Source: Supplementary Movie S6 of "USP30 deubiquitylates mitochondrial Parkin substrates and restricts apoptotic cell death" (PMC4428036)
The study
The authors use siRNA to deplete USP30, an enzyme of the mitochondrial outer membrane that removes ubiquitin, in cultured human cells, and test what it does in mitophagy and in responses to drugs that act on mitochondria or on BCL2-family proteins.

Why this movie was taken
It compares control and USP30-siRNA cells given ABT-737 (10 µM in the paper), a BH3-mimetic that binds anti-apoptotic BCL2-family proteins. The cells appear to be hTERT-RPE1 stably overexpressing YFP-Parkin (grey), transfected with siRNA for 72 h before the drug. DRAQ7 (magenta/pink) is a dye that cannot cross an intact plasma membrane and marks dead cells. Four panels: NT1 (non-targeting siRNA, top left), U30D1 (top right), U30D3 (bottom left) and U30Q6 (bottom right). D1 and D3 are separate USP30 siRNAs; Q6 is presumably a third, not described in the text available. Live imaging, 20x objective; printed clock 00:00 to 12:00 (h:min), 49 frames, so about 15 min apart. No scale bar is visible.

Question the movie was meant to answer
Does USP30 siRNA change how cells respond to ABT-737 over 12 h, compared with control siRNA, and if so how?

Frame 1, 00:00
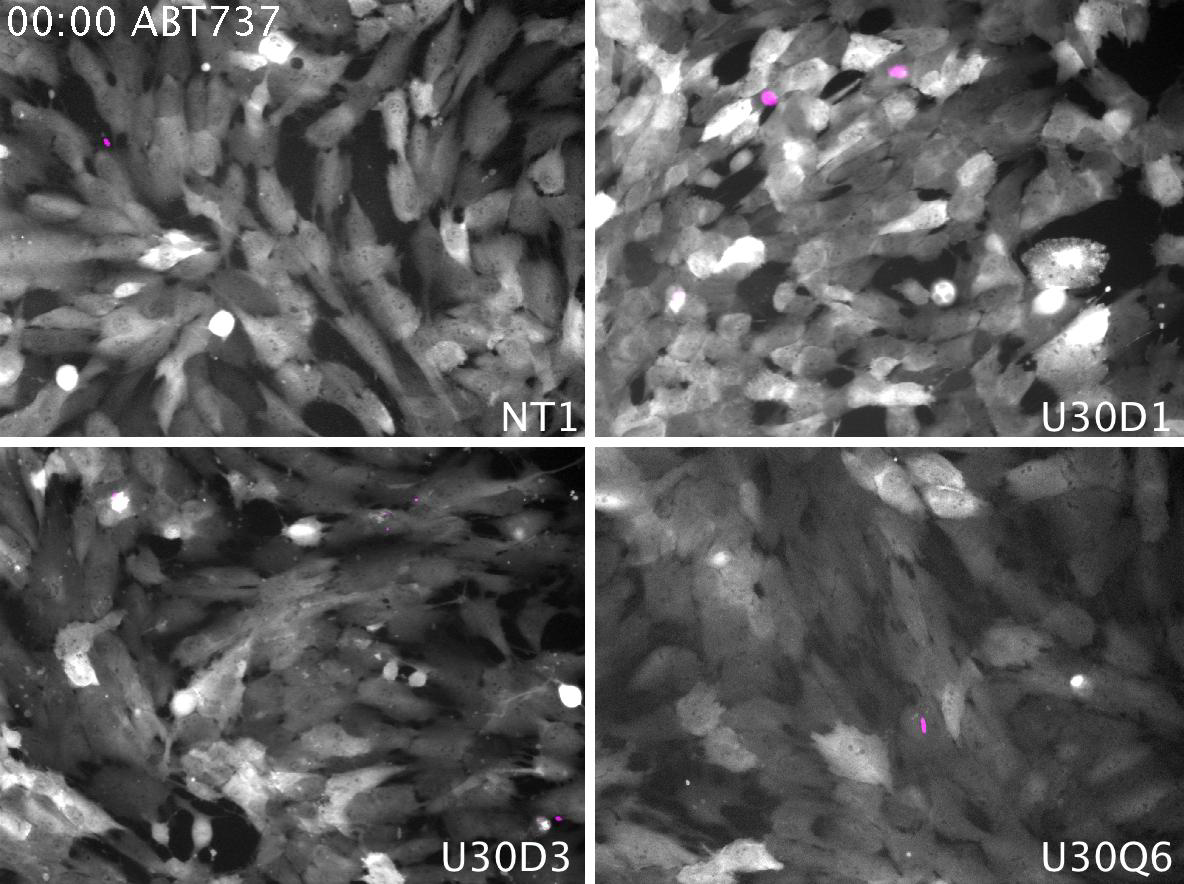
These epithelial cells stay alive partly because anti-apoptotic BCL2-family proteins at the mitochondrial outer membrane restrain BAX and BAK. ABT-737 occupies the BH3-binding groove of BCL-2, BCL-XL and BCL-w but, from other work, spares MCL-1, so many cells survive it alone. If the remaining restraint fails, BAX and BAK permeabilise the outer membrane, cytochrome c escapes and caspases dismantle the cell. USP30 sits on that same membrane and removes ubiquitin, opposing the ligase Parkin, so the experiment asks whether losing it shifts the threshold for death.

At time zero all four populations are largely viable. Most cells are spread and in contact with neighbours, and only a few nuclei or fragments per field admit DRAQ7, probably deaths from before the recording. YFP-Parkin is mostly diffuse, with no obvious mitochondrial clustering at this resolution, as expected for cytosolic Parkin without depolarisation; its level varies widely between cells. The scattered bright, round cells exclude DRAQ7 for the most part and could be mitotic or early apoptotic; one close pair in U30D3 may be new daughters. Density also differs, with fewer, broader cells in U30Q6, so later death must be judged against each field's own start. DRAQ7 will report late membrane rupture, lagging behind any mitochondrial commitment.

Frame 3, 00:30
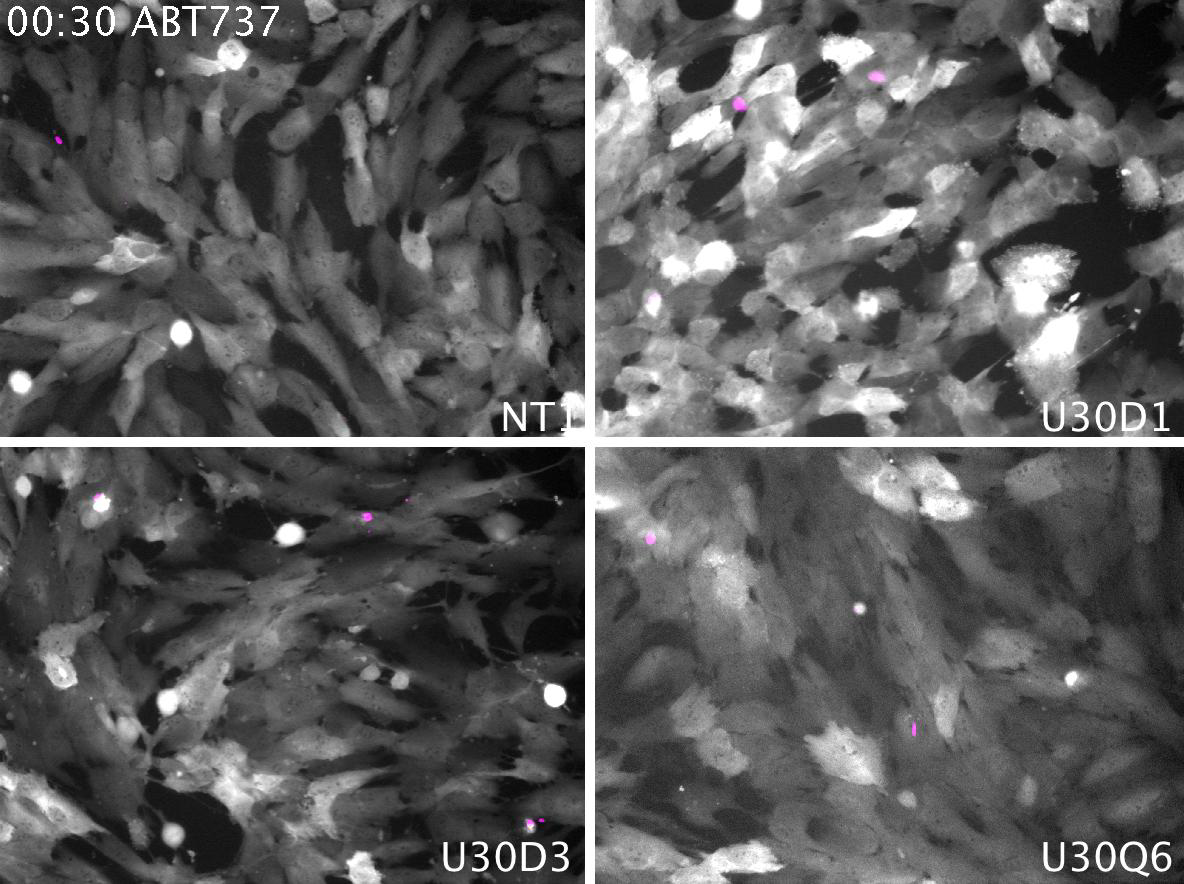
The four populations have barely responded yet. In U30D1 a few cells beside the cell-free area gain finely beaded margins, but the large fan-shaped cell there was already beaded at 00:00, its neighbours stay spread, and the share of open substrate has not grown. Beading with DRAQ7 excluded could be edge ruffling, local retraction or very early blebbing. In apoptosis, forceful contraction and blebbing follow caspase cleavage of ROCK1 (PMC8087448), but nothing here shows that these cells are committed to die.

NT1 is nearly unchanged, apart from a slow sideways drift of the field. U30D3 and U30Q6 each gain a DRAQ7-positive body by 00:15, but most of their cells stay spread. Those bodies could have drifted in, and so few do not show a drug effect. The close pair in the middle of U30D3 is still two rounded bodies that have not respread, so slow daughters or two separately rounded cells both remain possible. Another rounded U30D3 cell, beside a gap, stands alone and could be in mitosis.

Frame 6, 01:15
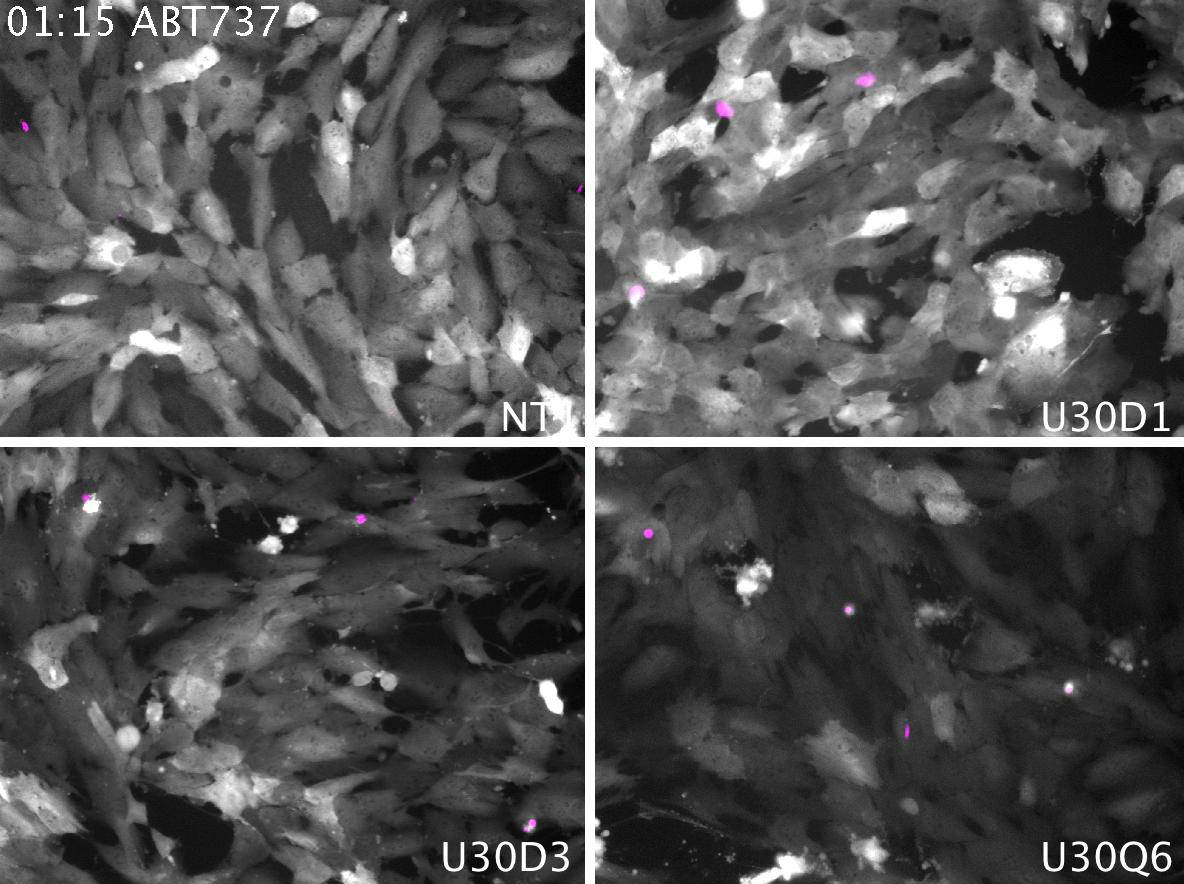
U30Q6 cells have begun to die by what looks like apoptosis: between 01:00 and 01:15 several spread cells collapse into clusters of blebs, leaving holes in the monolayer. The speckled, brighter cell is the clearest case. The new clusters exclude DRAQ7, so their plasma membranes are still sealed. Such an abrupt switch fits outer-membrane permeabilisation followed by caspase-driven contraction, though neither is measured here. The general Parkin dimming is probably display rescaling around the bright clusters, which may also make DRAQ7 in older bodies more obvious.

NT1 cells are still cycling: a rounded cell splits by 00:45 and its daughters are flattening by 01:15. Two U30D3 cells likewise divide around 01:00, one of them the lone rounded cell beside the gap, but another rounded cell there has become two lobed bodies by 01:15, either blebbing daughters or apoptotic fragments.

U30D1 cells have largely kept their spread form without new DRAQ7 entry, so they give no sign of early apoptosis so far. Early collapse in one siRNA field does not yet establish a USP30 effect.

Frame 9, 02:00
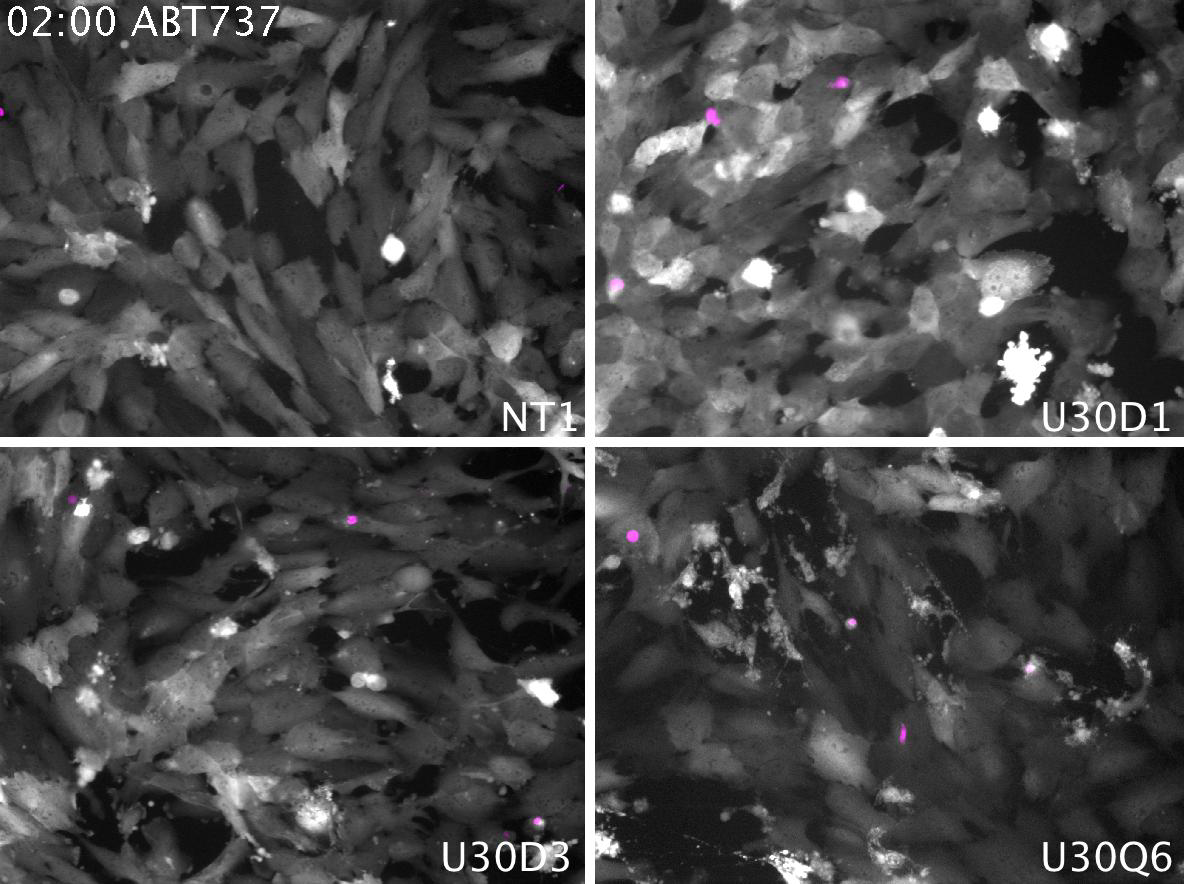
ABT-737 is now probably pushing cells in all four populations past the apoptotic threshold, the NT1 control included. NT1 loses one cell to blebbing from 01:30, two more break into blebs by 02:00, and another rounds up tightly, which could instead be mitosis. One of the new clusters lies where the daughters of the 00:45 division had flattened, so finishing mitosis apparently did not protect that cell. USP30 loss is therefore not required for this death, and any effect must lie in how many cells die or how early.

U30Q6 remains furthest along: collapse has spread across much of the field, leaving trails of fragments around widening holes. In U30D1 the large bright cell beside the cell-free area stays spread until 01:45, then is a compact, blebbed mass by 02:00, while several others round up. In U30D3 the two lobed bodies flatten by 01:30, so they were probably daughters, but a blebbed cluster stands at their site by 01:45, and scattered cells elsewhere collapse. Intact neighbours beside dying ones suggest cells differ in their reserve, perhaps in MCL-1.

The new clusters still exclude DRAQ7, so counting dye-positive bodies would miss nearly all of this death. YFP-Parkin probably brightens because contraction thickens the cell, rather than through mitochondrial recruitment.

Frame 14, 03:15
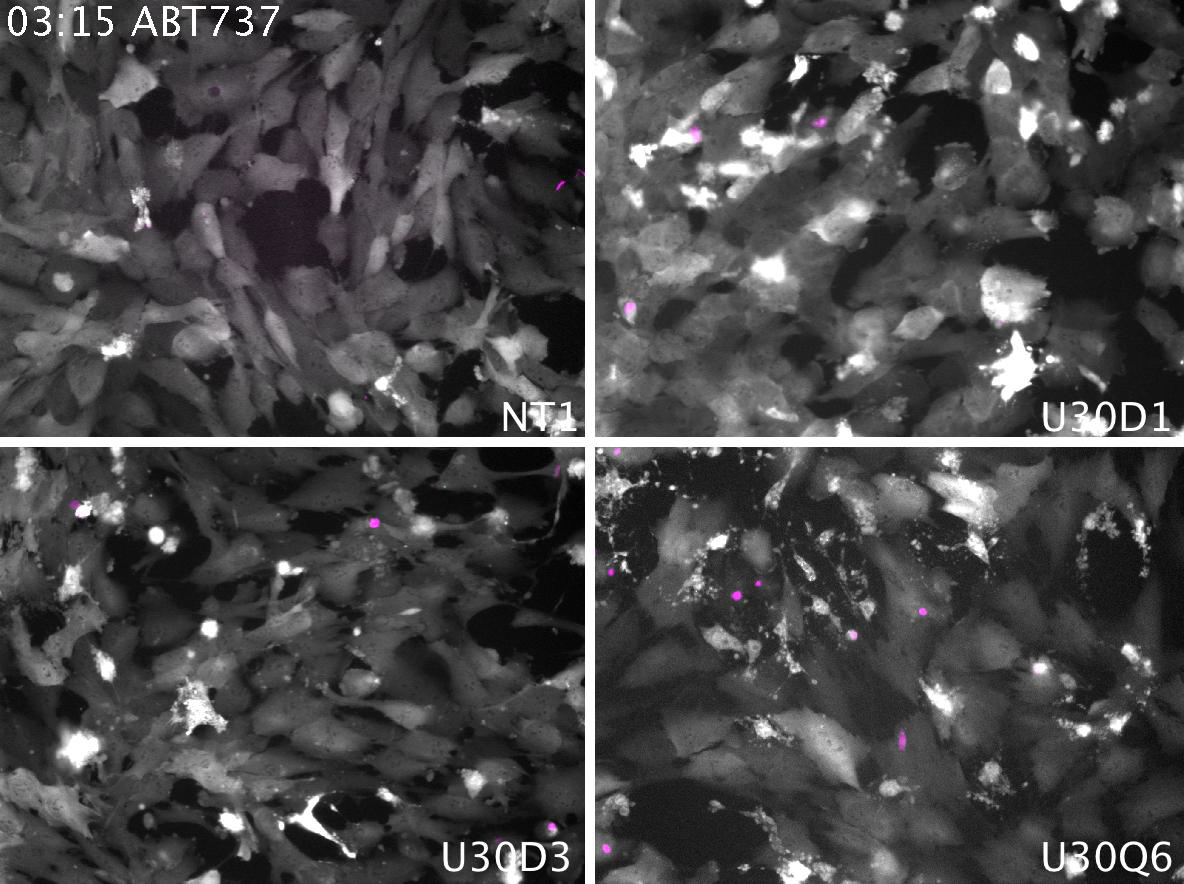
Apoptosis in U30Q6 is moving into its late phase, as plasma membranes sealed since the first collapses begin to fail. DRAQ7-positive bodies roughly double between 02:45 and 03:15, several lying among the fragments of cells that collapsed at about 01:15. That lag of nearly two hours fits secondary necrosis, in which uncleared apoptotic cells run out of ATP and rupture, although drifting bodies may contribute.

U30D1 and U30D3 are still mostly in the earlier, contractile phase. In U30D1 a group of neighbouring cells shrinks into compact clumps, and the large blebbed mass keeps changing shape, so its actomyosin is probably still active. One broad U30D3 cell blebs, then becomes a spiky remnant within about 30 minutes. Neither field gains clear DRAQ7 entry.

In NT1 the tightly rounded cell was mitotic: it splits by 02:30 and its daughters flatten, and a second cell probably follows. ABT-737 therefore still permits division there, with only scattered deaths. Its flickering dye-channel haze is background.

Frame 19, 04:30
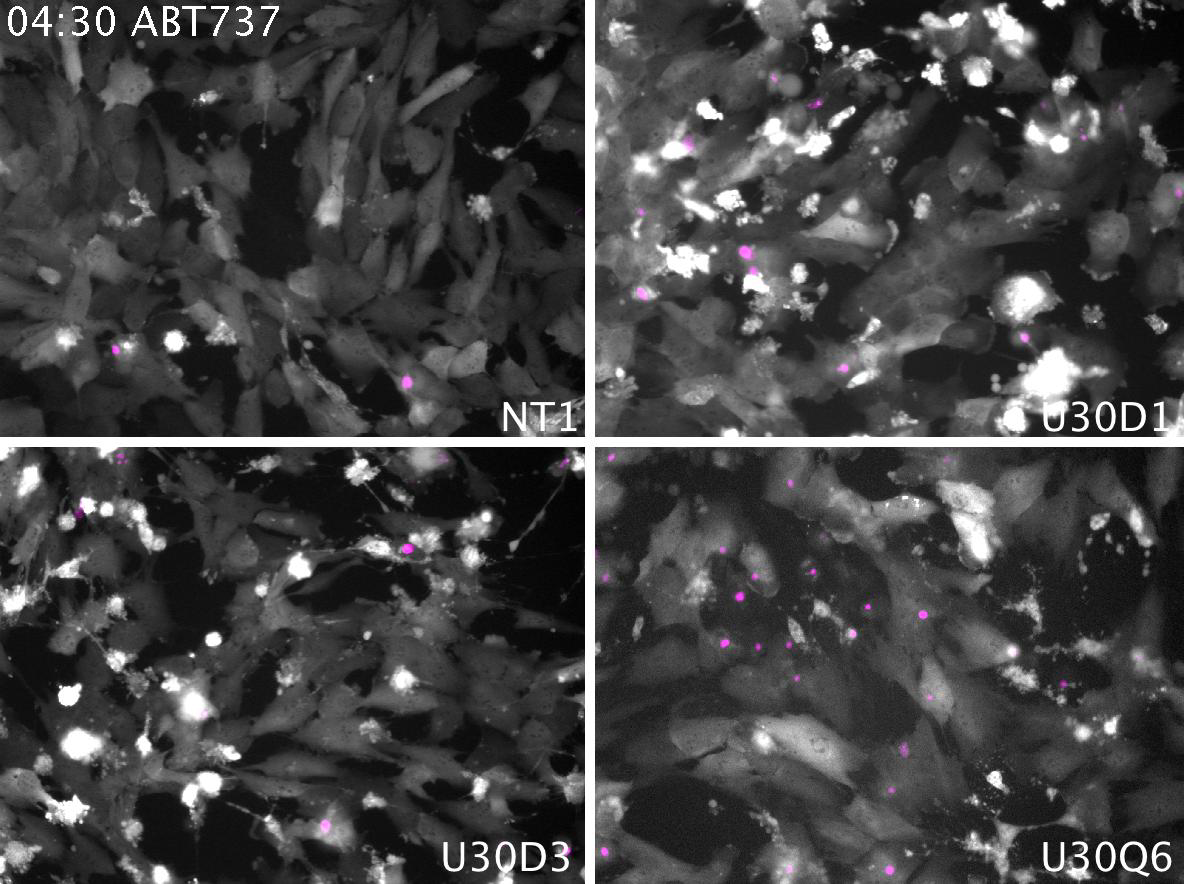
Plasma-membrane failure now reaches all four populations. In U30D1, a compact bright cell loses most of its YFP-Parkin between 03:15 and 03:30 as two DRAQ7 spots appear at the same site and then intensify. Loss of cytosolic protein with dye entry fits rupture, and the two spots could be a fragmented nucleus or two cells. In U30D3, the spiky remnant likewise vanishes by 03:45, and a DRAQ7 body marks its place by 04:00.

U30Q6 remains the most advanced: DRAQ7 bodies roughly double, from about 8 to 18, while many fragments around the early holes fade, probably through leakage or detachment. Broad neighbours remain spread, so death is still selective.

U30D1 and U30D3 keep recruiting new cells into blebbing, widening gaps. NT1 loses a few more, including several neighbours that bleb together around 04:00, and two blebbed cells admit DRAQ7 between 03:45 and 04:15, but most of its monolayer stays spread. All three USP30-siRNA fields now look worse than control, favouring sensitisation, though unequal starting densities still limit the comparison.

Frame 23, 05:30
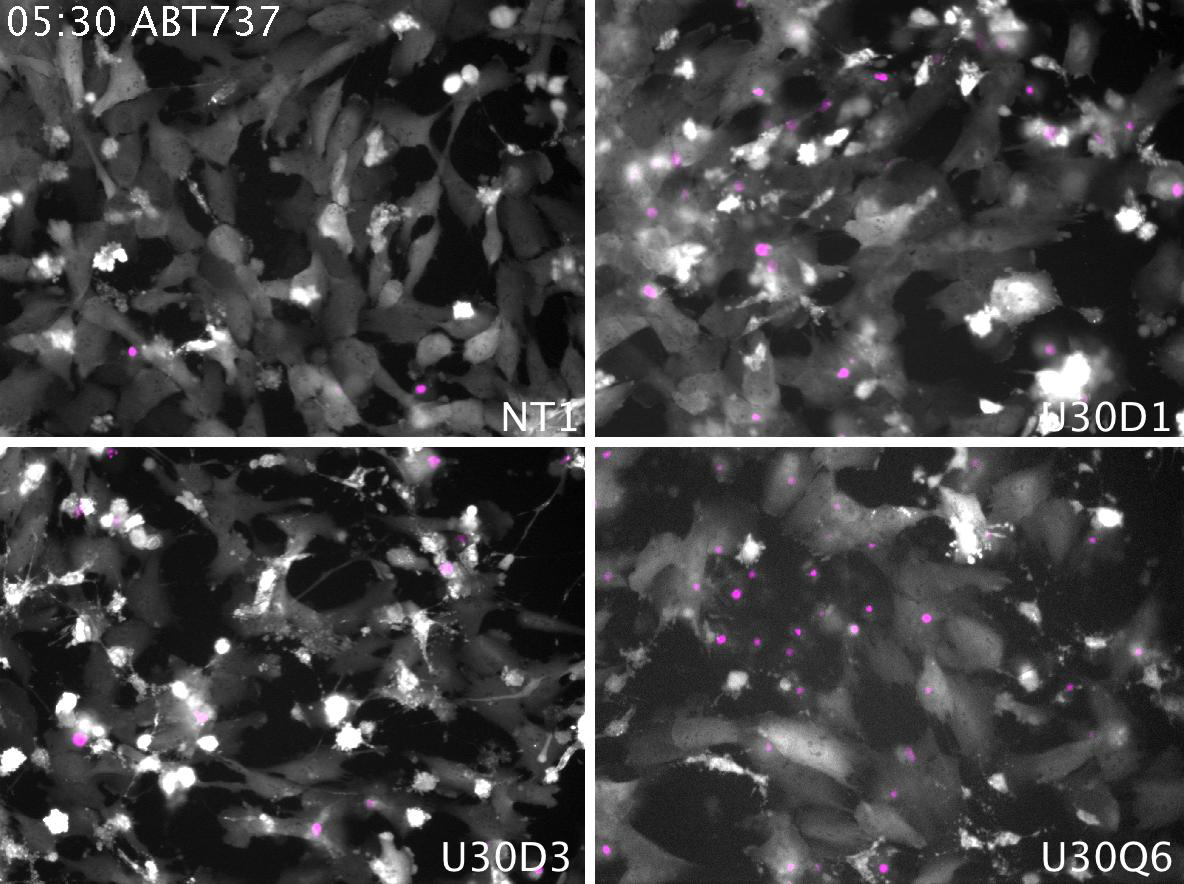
Apoptosis is still recruiting cells in every population, and the control is now joining in more visibly. In NT1 several more cells contract into blebbed clusters, mostly excluding DRAQ7, yet a bright round cell splits into a pair around 05:30, probably by mitosis. USP30 depletion may therefore mainly shift when cells cross the BAX/BAK threshold or how many do.

In U30D1 a spread cell beside the cell-free area blebs by 04:45 and is compact by 05:00. Another, elongated beside a gap, is gone from its place between 05:00 and 05:15, as a compact blebbed body appears at its far end, against the large bright cell; it has probably contracted there. DRAQ7 bodies also increase there, from about 11 to 17, so earlier casualties are rupturing. That large bright cell instead broadens without admitting dye, so its rounded form at 04:30 was not commitment.

U30D3 loses more spread cells and its gaps widen. In U30Q6 a bright cell frays, then blebs by 05:30, while broad neighbours persist. Bright Parkin puncta in one adjoining cell could be mitochondrial recruitment, aggregates or engulfed debris.

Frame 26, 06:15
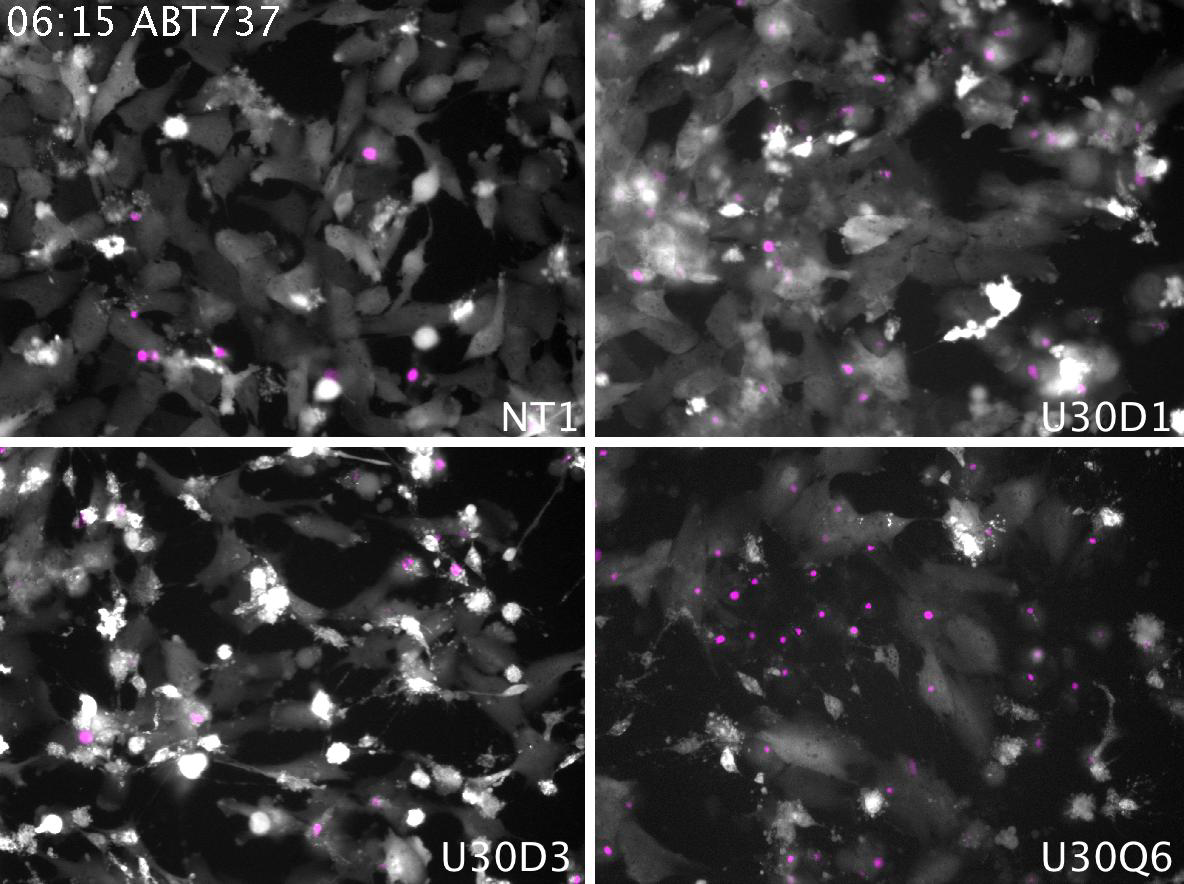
Membrane failure is now catching up with apoptosis in NT1: DRAQ7-positive bodies rise from two to about seven, some beside blebbed clusters. These are probably its earlier casualties entering secondary necrosis, although one body appears over spread cells and may have drifted in. The control is thus repeating the sequence seen first in U30Q6, later and with much more of its monolayer intact. Its bright pair dims and flattens by 05:45, supporting mitosis; newly rounded cells could be dividing or dying.

New commitment continues in the depleted fields. In U30D1, the bright cell beside the large gap, still broad at 05:30, folds inward by 05:45 and is a compact blebbed mass by 06:00, so its broadening only delayed death. The smaller body contracted against it stretches into a chain of blebs by 06:15. In U30D3, an elongated bright cell becomes a blebbed cluster by 06:00, still excluding DRAQ7.

In U30Q6 several cells shrink into blebs or thin remnants, and DRAQ7-positive bodies climb from about 25 to 35. The freshly collapsed cells themselves still mostly exclude dye, so the new spots are probably older casualties rupturing while fresh ones accumulate.

